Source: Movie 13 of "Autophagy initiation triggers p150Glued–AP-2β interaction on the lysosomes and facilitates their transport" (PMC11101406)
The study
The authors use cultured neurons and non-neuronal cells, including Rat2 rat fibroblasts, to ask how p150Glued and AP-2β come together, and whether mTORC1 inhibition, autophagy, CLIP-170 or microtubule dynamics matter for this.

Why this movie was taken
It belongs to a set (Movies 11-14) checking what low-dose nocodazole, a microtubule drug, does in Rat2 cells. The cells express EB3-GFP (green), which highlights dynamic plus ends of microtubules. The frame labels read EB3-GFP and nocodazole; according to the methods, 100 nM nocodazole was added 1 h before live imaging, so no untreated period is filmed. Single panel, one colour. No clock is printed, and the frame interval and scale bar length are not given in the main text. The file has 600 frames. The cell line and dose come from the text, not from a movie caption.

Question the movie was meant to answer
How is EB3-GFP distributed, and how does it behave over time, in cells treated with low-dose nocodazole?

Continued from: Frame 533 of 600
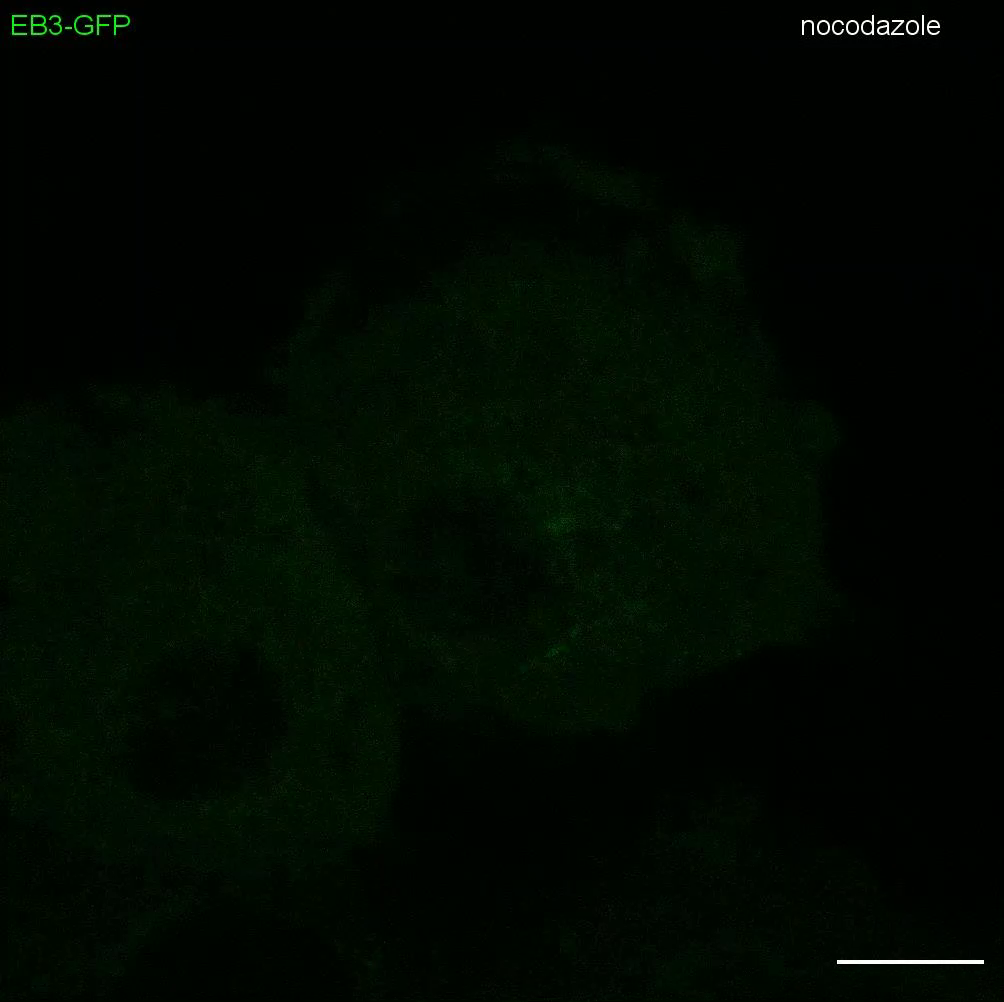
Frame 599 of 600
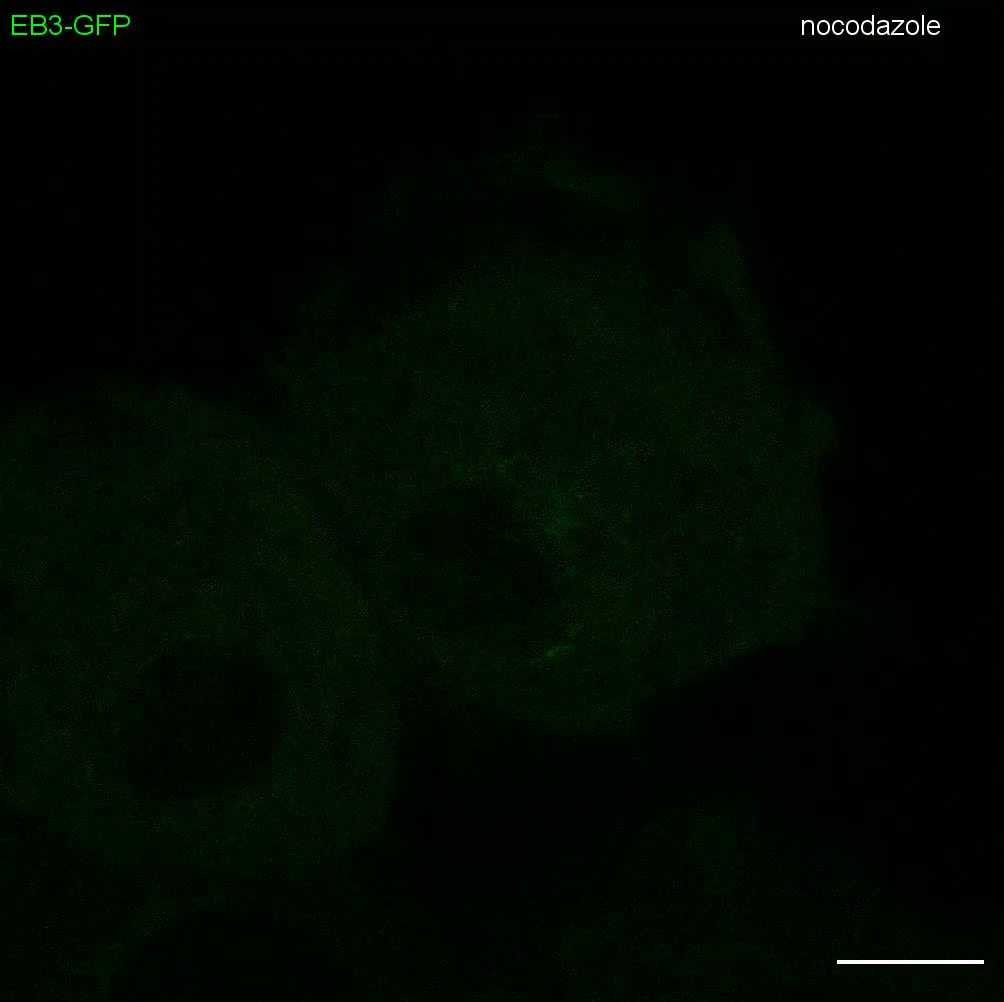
The central fibroblast ends the movie much as it began, with EB3 held at two sites beside the nucleus and no outward comet stream. The cluster keeps its place and weakens slightly at the very end, and the streak stays in its old position throughout, dimmer than at the start but never lost. That persistence again favours a lasting track with changing EB3 occupancy or focus over microtubule loss.

At the same cell's free corner, the patch of thin lamella extends back along the margin as a tapering strand by about frame 570, partly refilling the corner that had drawn back, and the small bulge persists. The margin can therefore still protrude in the drug, probably by actin assembly.

Overall, fewer than 1 in 100 of the EB3 spots that could be followed in this movie made a directed run. In the companion film of vehicle-treated EB3-GFP cells, long comets are plentiful and nearly a quarter of followed spots do so. This fits low-dose nocodazole leaving some microtubules while suppressing sustained plus-end growth, which would leave few moving EB3 sites for partners such as p150Glued. Bleaching, the small number of cells and the missing untreated period for these same cells keep the link to the drug an inference.

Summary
In Rat2 fibroblasts, EB3 binds the newly added tubulin lattice at growing microtubule ends and leaves as it matures, so EB3-GFP normally reports growth as moving comets. Nanomolar nocodazole slows this growth and shortens EB3 comets in other cells, and higher doses leave comets on nearly stationary microtubules (PMC8606533). After about an hour in the drug, most EB3 here is diffuse in the cytosol, with sparse small spots. These hold their place, often for tens of frames, then fade; they become fewer and fainter through the movie but never form a comet stream.

The central cell keeps EB3 at a streak along the nuclear margin and a nearby juxtanuclear cluster. Both stay in place throughout. The streak loses contrast slowly, is weakest around 360-390 and then levels off, while the cluster stands out most around 404-423. EB3 probably exchanges on persistent sites. The nucleus and a vacuole-like gap also lose contrast with the cytosol, so slow focus drift could contribute. Diffuse signal falls by about 40%, probably through bleaching. The cell's free corner draws back and rounds mainly between 229 and 305, the thin lamella beyond it later thickens, a bulge forms from about 457, and the corner partly refills by about 570.

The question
The movie answers the question well for distribution and behaviour in these treated cells. EB3-GFP is mostly diffuse, with small spots that stay put and two lasting juxtanuclear sites in the central cell. Frames 1 and 77 best show the sparse spots; frames 153, 305, 457 and 599 show the fixed sites. Following spots through the whole movie gives almost no directed runs: 3 of about 400, against nearly a quarter of about 1,650 in the companion vehicle-treated EB3-GFP movie, where comets are long and plentiful. The difference remains when that movie is dimmed and made noisier, so faint signal alone does not explain it.

The comparison supports suppressed plus-end growth, but it rests on one field per treatment, and no untreated period of these cells is filmed. The unknown frame interval prevents speed estimates, and bleaching and focus make late loss of spots uninformative. The movie also says nothing directly about p150Glued or AP-2β.

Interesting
First, the nuclear-margin streak outlasts every peripheral spot. It could be a stable or bundled microtubule array that EB3 decorates along its lattice, perhaps helped by overexpression. I am fairly sure that the site persists, but less sure what it is. Staining for acetylated tubulin and endogenous EB1 or EB3, plus photobleaching recovery, would test this.

Second, the cluster gains contrast around 347-423 while the streak loses it. It could be a centrosome or Golgi site where microtubules start and stall; confidence is low to moderate because focus drift could mimic the change. A juxtanuclear focus also persists in the CLIP-170-GFP cell of the companion nocodazole movie, which fits an organising site. Imaging with centrin or pericentrin, a Golgi marker and fast z-stacks would help.

Third, the central cell's free corner retracts and later partly refills, and a small bulge forms on the outer margin. Actin-driven ruffling or blebbing, or contractility raised by GEF-H1 release, could explain this; confidence in a drug link is low. Actin imaging with vehicle controls and ROCK inhibition would test it.

